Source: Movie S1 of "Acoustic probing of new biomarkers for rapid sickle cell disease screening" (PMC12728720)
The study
The authors put diluted human blood or plasma in a microfluidic chip that applies surface acoustic waves (SAW), and image the sample to look for measurements useful in sickle cell testing. Two identical transducers, one on each side of a PDMS channel on lithium niobate, produce a standing acoustic field in the fluid and also heat it.

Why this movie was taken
It shows one run on whole blood diluted 1:10 in PBS. The donor and genotype (healthy HbAA or HbSS) are not stated. Brightfield, 10x objective, no stain or label; grey level is transmitted light. Single panel: the channel (1 mm wide, 80 µm high) runs vertically between the two dark side lines, with PDMS outside them. Recorded at 2.5 frames per s; the printed clock (min:s) runs from 00:01 to 01:50 over 275 frames. In the standard protocol, 1.5 W input at about 20 MHz takes the channel from about 21 °C to 90 °C in about 110 s; whether this run followed it exactly is not stated. Text with a temperature is overlaid in some frames. No scale bar is seen.

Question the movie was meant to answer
What happens to the contents of a whole blood sample, in arrangement and appearance, while SAW is applied and the temperature rises?

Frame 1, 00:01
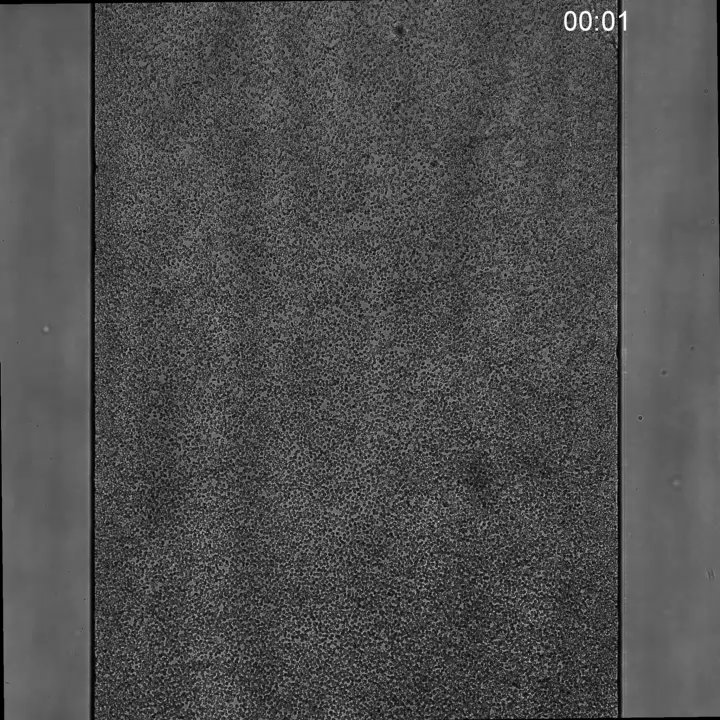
The system is whole blood reduced to a dilute suspension: mostly red cells, with rarer white cells and platelets, in PBS carrying about a tenth of the usual plasma protein. Each red cell is a flexible, nucleus-free bag of concentrated haemoglobin, held in a biconcave disc by a spectrin skeleton under its membrane. Haemoglobin makes the cell denser and less compressible than the fluid and gives it most of its contrast here, by refraction and some absorption.

The run will challenge this system in two ways. Sound should push cells toward pressure nodes, probably about 100 µm apart at this frequency. Heat should then test the proteins: in other work, spectrin denatures at 49 to 50 °C and almost no red cells remain discs (PMC6526551), and haemoglobin unfolds and aggregates with further or longer heating. HbS may be slightly less heat-stable than HbA, but in one solution study their heat-induced aggregation did not differ significantly (PMC3399823).

At 00:01 the red cells are dispersed and apparently intact. Dark, separate cells fill the channel from wall to wall, with only small, irregular cell-free gaps and no regular lines, so there is no sign of acoustic sorting. Cells partly overlap through the 80 µm depth, and at this magnification I cannot judge sickling, genotype or the minor cell types.

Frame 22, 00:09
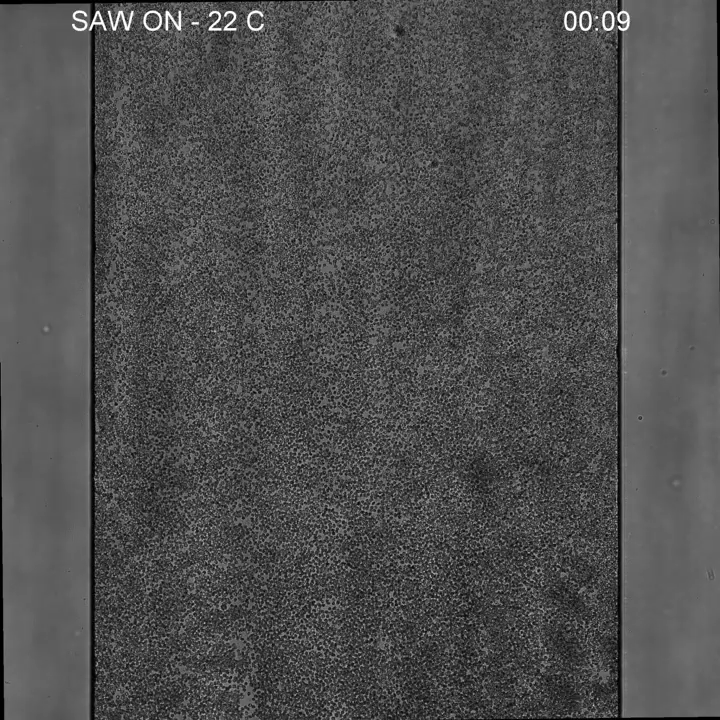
The red cells have just started to move in response to sound, with almost no heating yet. Until about 00:08 they keep an even distribution and merely drift together along the channel at under 1 µm per second, so these first seconds are a baseline, probably before the sound was on. At 00:09, where the label reads SAW on at 22 °C, they draw apart within one 0.4 s step, opening larger cell-free patches. The patches are clearest toward one end of the viewed channel, near both walls and left of its middle, while cells begin to crowd into darker spots between them. The rest of the suspension still looks nearly even.

Acoustic radiation force is the likely cause, pushing the dense, stiff, haemoglobin-filled cells sideways toward pressure nodes. The one-ended start suggests that the field is stronger or builds up sooner at that end; streaming could contribute. At 22 °C, spectrin and haemoglobin should both be stable, and cells still look dark and separate, so this is passive rearrangement, with no visible sign of lysis.

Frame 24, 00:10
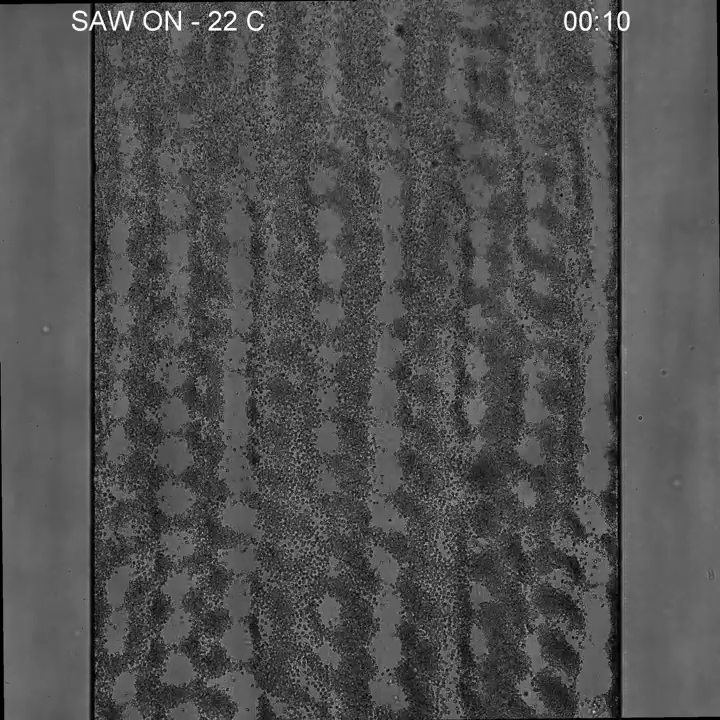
The red cells are being sorted by sound within less than a second, faster than they could respond by any change of their own. They leave eight or more lanes running along the channel and crowd between them, mostly opening the lanes in one 0.4 s step and then clearing stragglers. Most lanes lie about 105 to 120 µm apart, with a few closer or wider, close to the half-wavelength expected near 20 MHz. This strongly supports radiation force driving dense, stiff cells to pressure nodes, at tens of micrometres per second.

Sorting is most advanced toward the end of the viewed channel where the first patches opened and least advanced at the opposite end, so the field probably differs in strength along the channel. The lanes are also beaded about every 81 µm along their length, so the field probably has a lengthwise component too. Blurred, slanted clumps near one wall suggest cells stacking or lifting out of focus, perhaps with streaming.

Cells stay dark and separate where resolvable, and the label still reads 22 °C: they are displaced, with no visible lysis.

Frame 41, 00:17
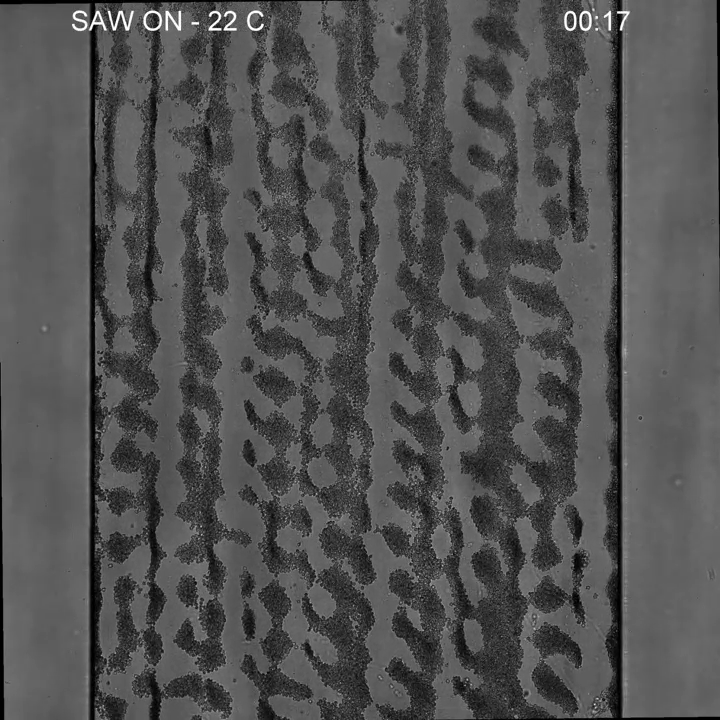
The red cells finish gathering into lanes and then slow down, so the sound field has brought the lanes themselves close to a mechanical balance. Through about 00:13, scattered cells leave the broad middle strips and pack into islands, slanted bars and narrow strands; from 00:14 to 00:17 the overall pattern barely changes, although cells within it still shift slowly. Opening the lanes took about a second, and compaction about three more.

Radiation force probably still holds the cells. Once they touch, short-range attraction from sound scattered between cells could help tighten the groups; plasma-driven rouleaux are less likely at this dilution. Islands repeat about every 82 µm along the channel, supporting a lengthwise variation in the field. The darkest strands probably contain cells stacked through the depth or turned on edge.

Individual cells remain dark and rounded at island edges, with no clear budding or widespread lysis. The label still reads 22 °C, but it may mark the switch-on temperature, so some warming is possible.

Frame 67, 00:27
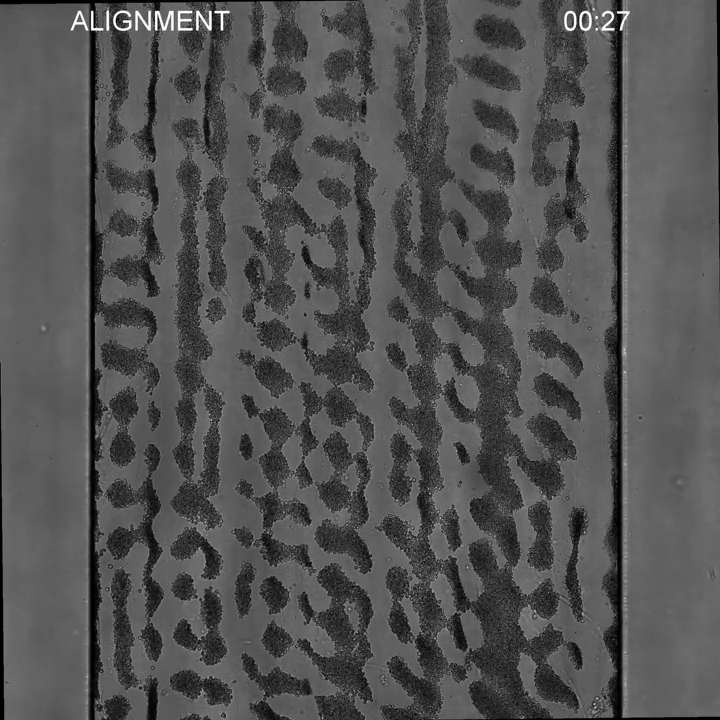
The red cells are still being rearranged, slowly, into a more regular lattice: the lanes have settled, but the cells within them have not. Over these ten seconds, cells shift along and between neighbouring strands. Loops and long strands, mainly toward the upper part of the view, break or merge into compact islands and short bars, while much of the lower pattern and the broadest packed strip change less. The islands keep a spacing of about 84 µm, supporting a fixed lengthwise component of the field.

The slow pace fits weak lengthwise forces acting on crowded cells, probably helped by sound scattered between them and by streaming. Warming could also shift the field by changing sound speed. Steady heating under the standard protocol would put the fluid in the low 30s °C, but heating is usually fastest at first, so it may already be above 40 °C, where other work finds the spectrin network disordered but not yet denatured (PMC6526551). Consistent with that, cells at island edges stay separate and disc-sized, with no visible budding, fading or lysis; the label now reads only alignment.

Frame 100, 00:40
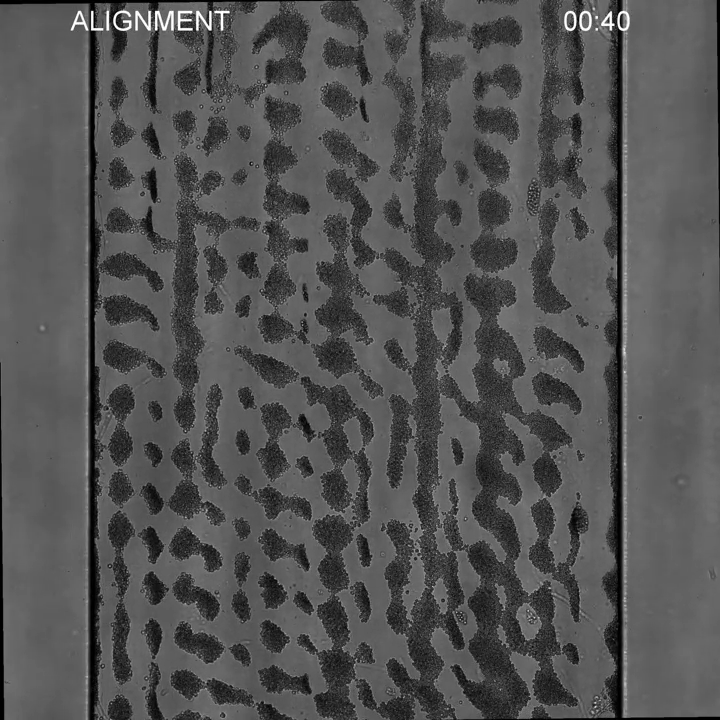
The red cells keep being redistributed among fixed trapping sites, and the lattice becomes more regular. Long strands and loops break up gradually. The fused strip beside the broad central lane separates into a ladder of islands in its upper part, still about 84 µm apart, while one loose bridge of cells forms between neighbouring lanes. This mixture of splitting and joining fits a sound field and streaming that drift as the fluid warms, with crowded cells slowly following.

Small oval groups of pale, bright-rimmed cells also appear between the strands. At least one group comes from a dark, stacked bar near one wall: bright-rimmed cells work loose from its end by about 00:34, cross roughly 60 µm and settle beside the next lane. They are probably red cells held at another depth, which changes their refraction; white cells cannot be excluded.

In the last second or two, single red cells at strand edges start to change, from broad, bright-rimmed discs to small, dark dots. This may be the first structural response to heat: steady heating would give about 40 °C, but heating fastest at first would bring the fluid near the 49 to 50 °C at which spectrin denatures (PMC6526551). There is no fading or widespread lysis.

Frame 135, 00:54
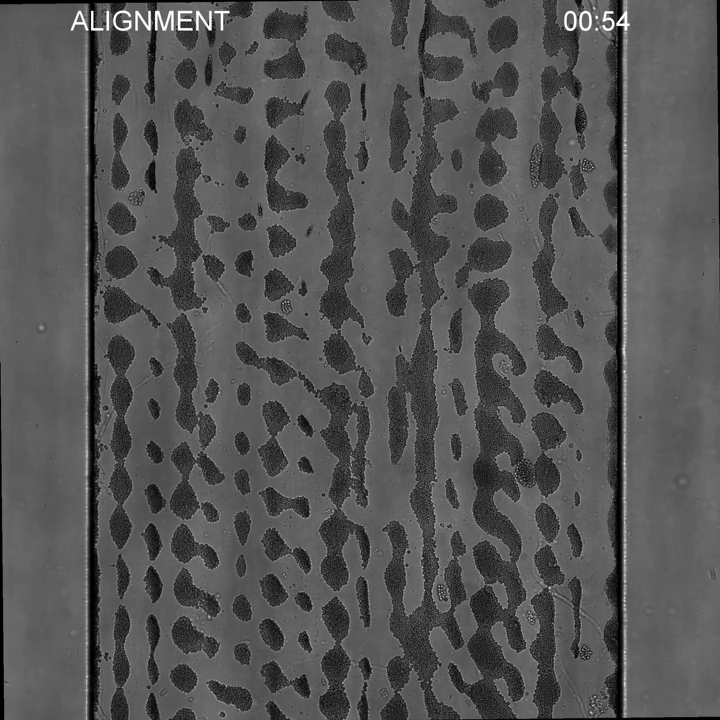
The red cells probably turn from discs into spheres, the first clear structural response to heat, and pack into tighter aggregates. Between about 00:39 and 00:44, stray cells change from broad, bright-rimmed discs into compact dark dots about 6 µm across, close to the size of a sphere holding a normal red cell's volume. The packed area shrinks by about a tenth by 00:50, neighbouring cells sit closer together, and ragged strands become smooth-edged islands, some touching like beads. A slow focus drift is clear only after about 00:45, so it is unlikely to explain the change. Spectrin failure is the likely cause: at 49 to 50 °C, other work finds almost no discs left (PMC6526551), and the paper's plasma run is labelled 60 °C by about 00:49. Budding is not resolved.

The aggregates then nearly stop moving, but the pale, bright-rimmed groups do not all stay trapped. Near 00:54 one leaves a strand beside a wall and jumps about 140 µm between islands in under a second, still holding together. It probably lies at a different depth from the red-cell islands, where streaming can carry it. Its cells sit about 8 µm apart, like the red cells, so these groups may be red cells out of the focal plane; white cells remain possible. I see no fading or lysis.

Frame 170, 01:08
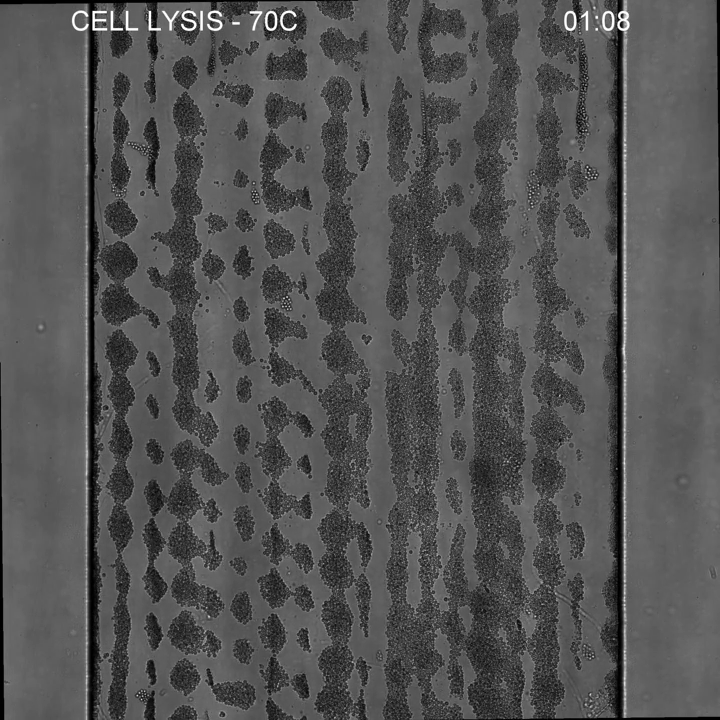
The red cells lose their tight packing and spread, while each keeps its size. Until about 01:01 they mostly shift slowly between strands. Between 01:03 and 01:08, smooth islands become coarse and lumpy as round cells stand out individually, and cells spread into gaps and loops, fusing neighbouring strands into broad, paler bands. The packed area grows by about 15 percent over the interval, yet an isolated cell stays a dark sphere about 6 µm across, so cells are separating rather than swelling. Bands in the half away from the beaded islands change most, so heating or the sound field may be uneven.

The label reads "cell lysis - 70C" from 01:01. At this heat membrane proteins other than spectrin are probably failing, and altered acoustic properties of the cells, or a shifted field, could weaken the forces that packed them. Yet the fluid is hardly darker than before and most cells still contrast with it, so widespread haemoglobin loss has not begun, and budding is not resolved.

Some pale clusters persist, and bright-rimmed cells now also fill a formerly dark strand near one wall. This favours red cells seen at another depth over white cells, without settling it.

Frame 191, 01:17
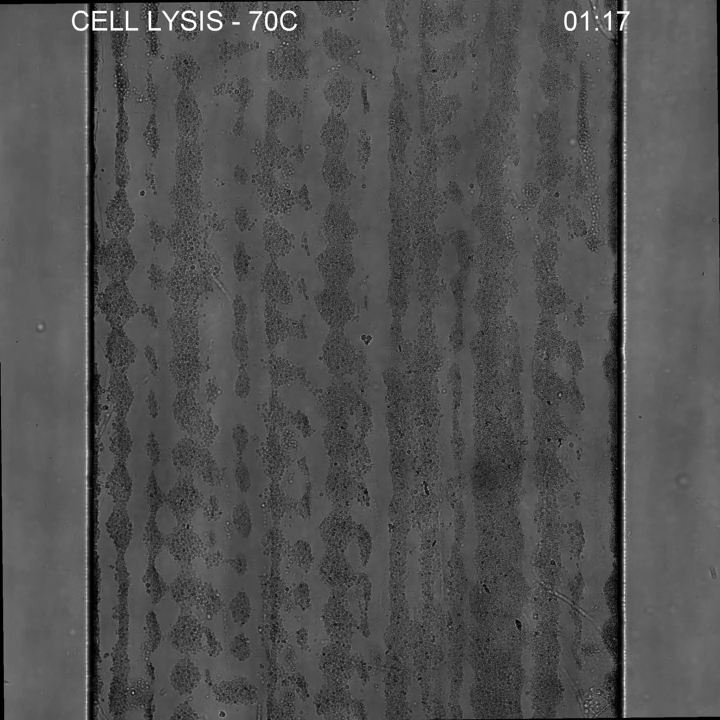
The red cells now lyse, emptying haemoglobin into the fluid. Isolated cells stay dark until about 01:10, then pale fastest from about 01:10 to 01:13, keeping their size of about 6 µm as they turn into faint, hollow outlines. The fluid between cells starts to darken at almost the same moment, first in the half where packing loosened most, and is more than a tenth darker by 01:17, while the PDMS outside is nearly unchanged. This opposite change points to released haemoglobin rather than dimmer lighting, although early protein aggregation could also cloud the fluid. Heat has probably made the membranes leaky after skeleton failure, leaving ghosts; paling is uneven and some cells, including an isolated trio, remain dark.

The ghosts largely keep the lane pattern, but islands loosen and beads merge. Losing dense contents should weaken the acoustic force on them, while sticky denatured protein may hold them together. Small dark specks appear mainly in the broad bands, possibly protein or membrane aggregates.

Many bright-rimmed cells drift against strands and fade too, as red cells at another depth would when they lyse, though heated white cells could also lose contrast.

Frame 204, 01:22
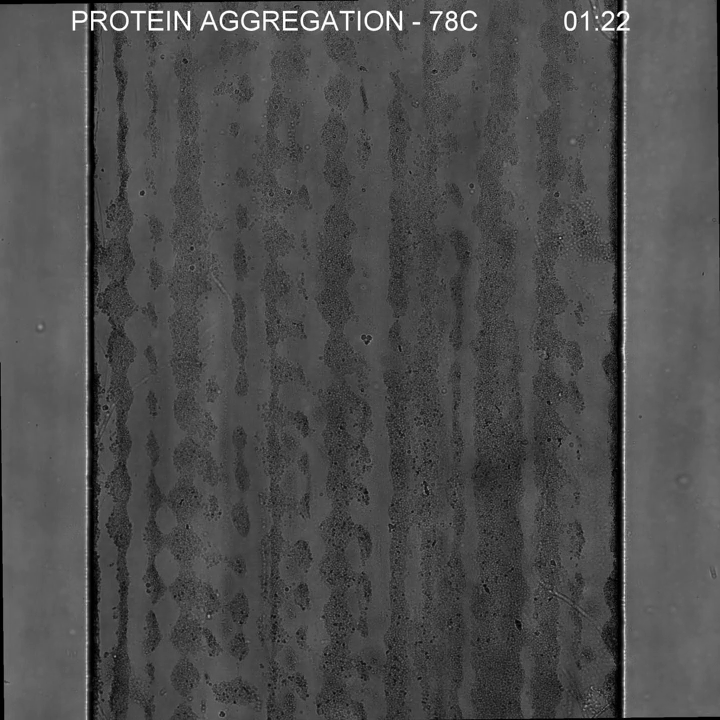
Haemoglobin and plasma proteins are probably now unfolding and sticking together, as the label changes from lysis to "protein aggregation - 78C" near 01:19. The visible change is gradual: the ghosts fade further, and round outlines blur into fine-grained bands. The fluid goes on darkening as steadily as it did during lysis, by about another tenth, although most cells have already emptied; ghost-to-fluid contrast falls, especially in the upper lanes. Haemoglobin still leaking from ghosts, heat-altered haemoglobin that absorbs more light and light-scattering aggregates could all contribute; brightfield cannot separate them.

The ghosts largely keep their lanes although, emptied, they should feel a weaker acoustic force. Denatured protein may be gluing them together or to the surfaces, but the sound field may also still hold them. The medium has not set everywhere, because the bright-rimmed strand near one wall breaks up and spreads into a loose patch against it.

The largest dark specks stay put and hardly grow, so I should not treat them as new aggregates; surface debris is possible. The isolated trio stays dark, so emptying remains incomplete.

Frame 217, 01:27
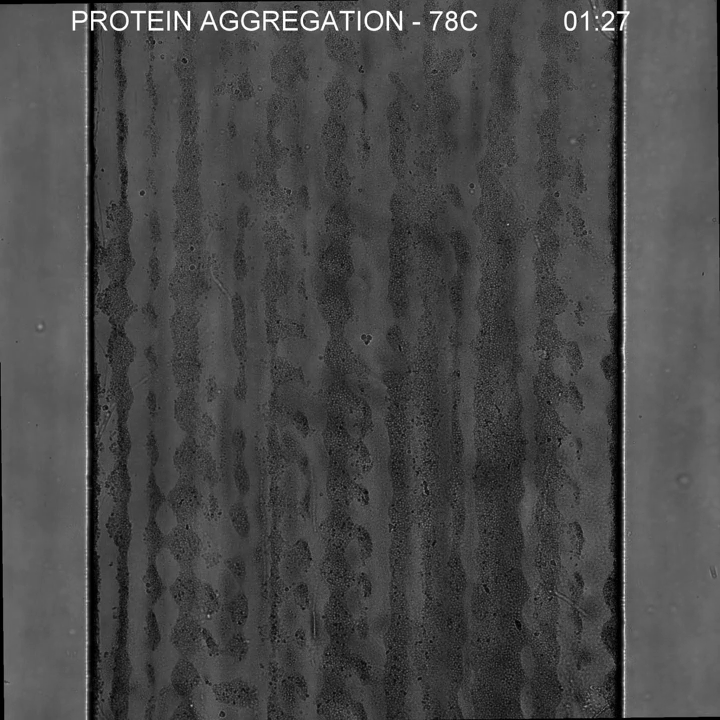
The proteins are probably still aggregating, mostly in and around the red-cell ghosts. The channel darkens slowly and unevenly while the PDMS barely changes, so haemoglobin and aggregates in the fluid are likelier causes than dimmer lighting. Smooth, diffuse shadows now extend beyond several ghost bands, especially in the middle lanes, leaving wavy-edged paler strips between them. Unfolding haemoglobin may be collecting close to where it was released. Heat-altered haemoglobin that absorbs more light, or defocus, could also contribute.

The ghost bands become more evenly grained, perhaps as denatured protein condenses on or inside the membranes. They hardly move, and even small island outlines persist, which fits protein glue or adhesion to the surfaces, although the sound field may still hold them.

The loose bright-rimmed patch near one wall largely disappears, so its cells have probably dispersed or lost contrast. The isolated trio remains dark, and the large specks still stay put without obvious growth.

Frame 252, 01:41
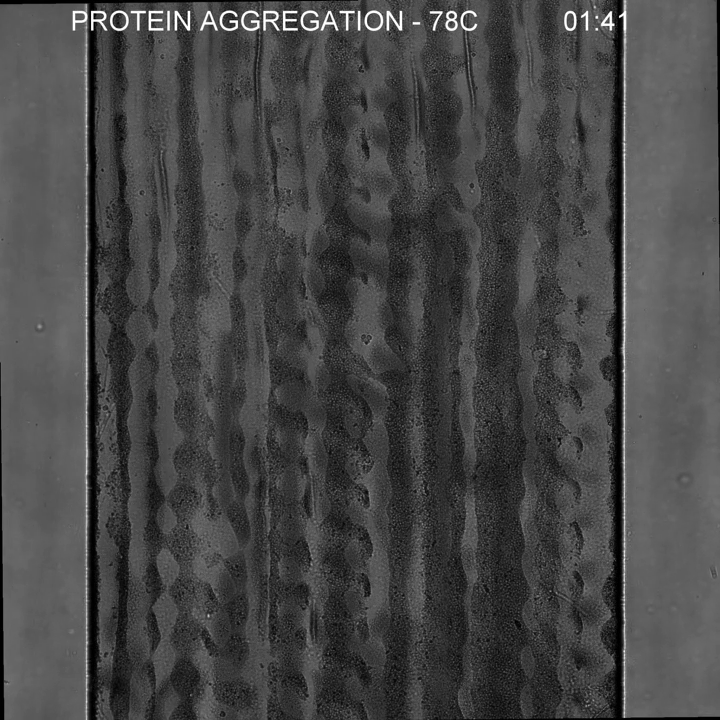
The proteins are probably condensing into a denser, gel-like coagulum around the red-cell ghosts. The general darkening of the fluid stops by about 01:31; after that the diffuse shadows darken and gain smooth, scalloped edges, mostly by about 01:36 and more slowly afterward, while the strips between stay pale or lighten slightly. This separation fits unfolded haemoglobin and plasma protein joining into a network that leaves protein-poorer fluid outside. The sharper borders make defocus a less likely explanation.

Dark cross-bridges strengthen between middle lanes, where few ghosts are visible, so the aggregating material is not confined to cells. In the paper's plasma run, protein aggregates also line up in lanes about 100 µm apart with no red cells, so sound can template lanes without ghosts. That run shows no clear lengthwise repeat, whereas the scallops here keep the old 84 µm repeat, so ghosts probably add to the template. Fine paired lines also appear along the upper lanes from about 01:30 and strengthen; they could be protein strands, or creases and cracks in a shrinking gel.

Ghost grain and the isolated dark trio hardly move, consistent with gelation or surface adhesion. The unchanged 78C label probably marks a stage, so the fluid may be hotter.

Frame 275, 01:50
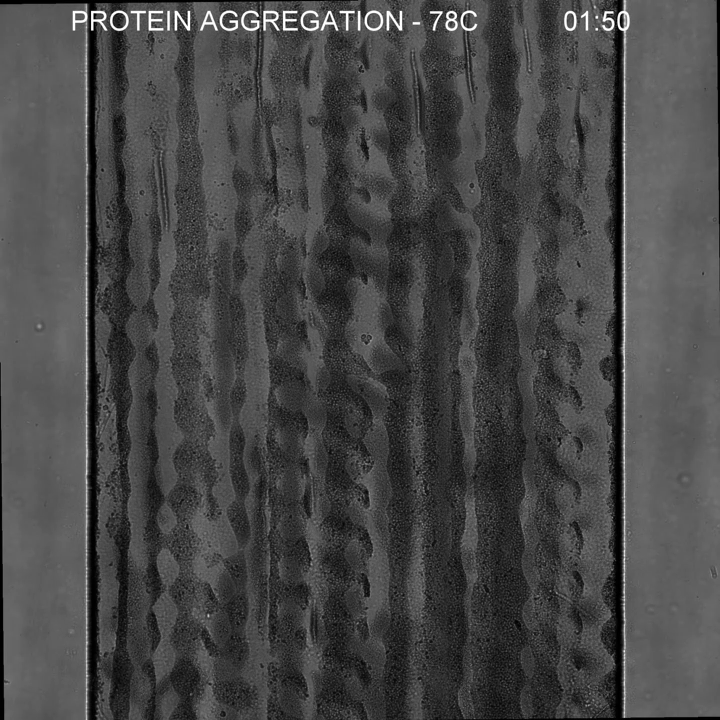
The coagulated protein has nearly set into its final pattern, although some aggregating material between the lanes can still move or form. Most dark, scalloped borders and ghost grain stay put without clear further darkening, as expected of a cross-linked or surface-bound network. One lane is the exception: a diffuse dark tongue advances steadily along its pale strip, roughly 170 µm in nine seconds, or nearly 20 µm per second. This is probably protein-rich fluid being carried by residual streaming, or an aggregation front spreading through unfolded protein. Near one wall, a faint shadow between two pale strips clears toward the upper end, so gelation is not complete everywhere.

The paired lines do not all keep lengthening: some sharpen, partly because focus drifts slightly, while others shorten a little, which fits creases in a relaxing gel at least as well as growing protein strands.

The isolated trio remains dark. The run ends with ghosts and denatured protein still recording the lanes that sound imposed on intact red cells; whether sound still holds them cannot be judged.

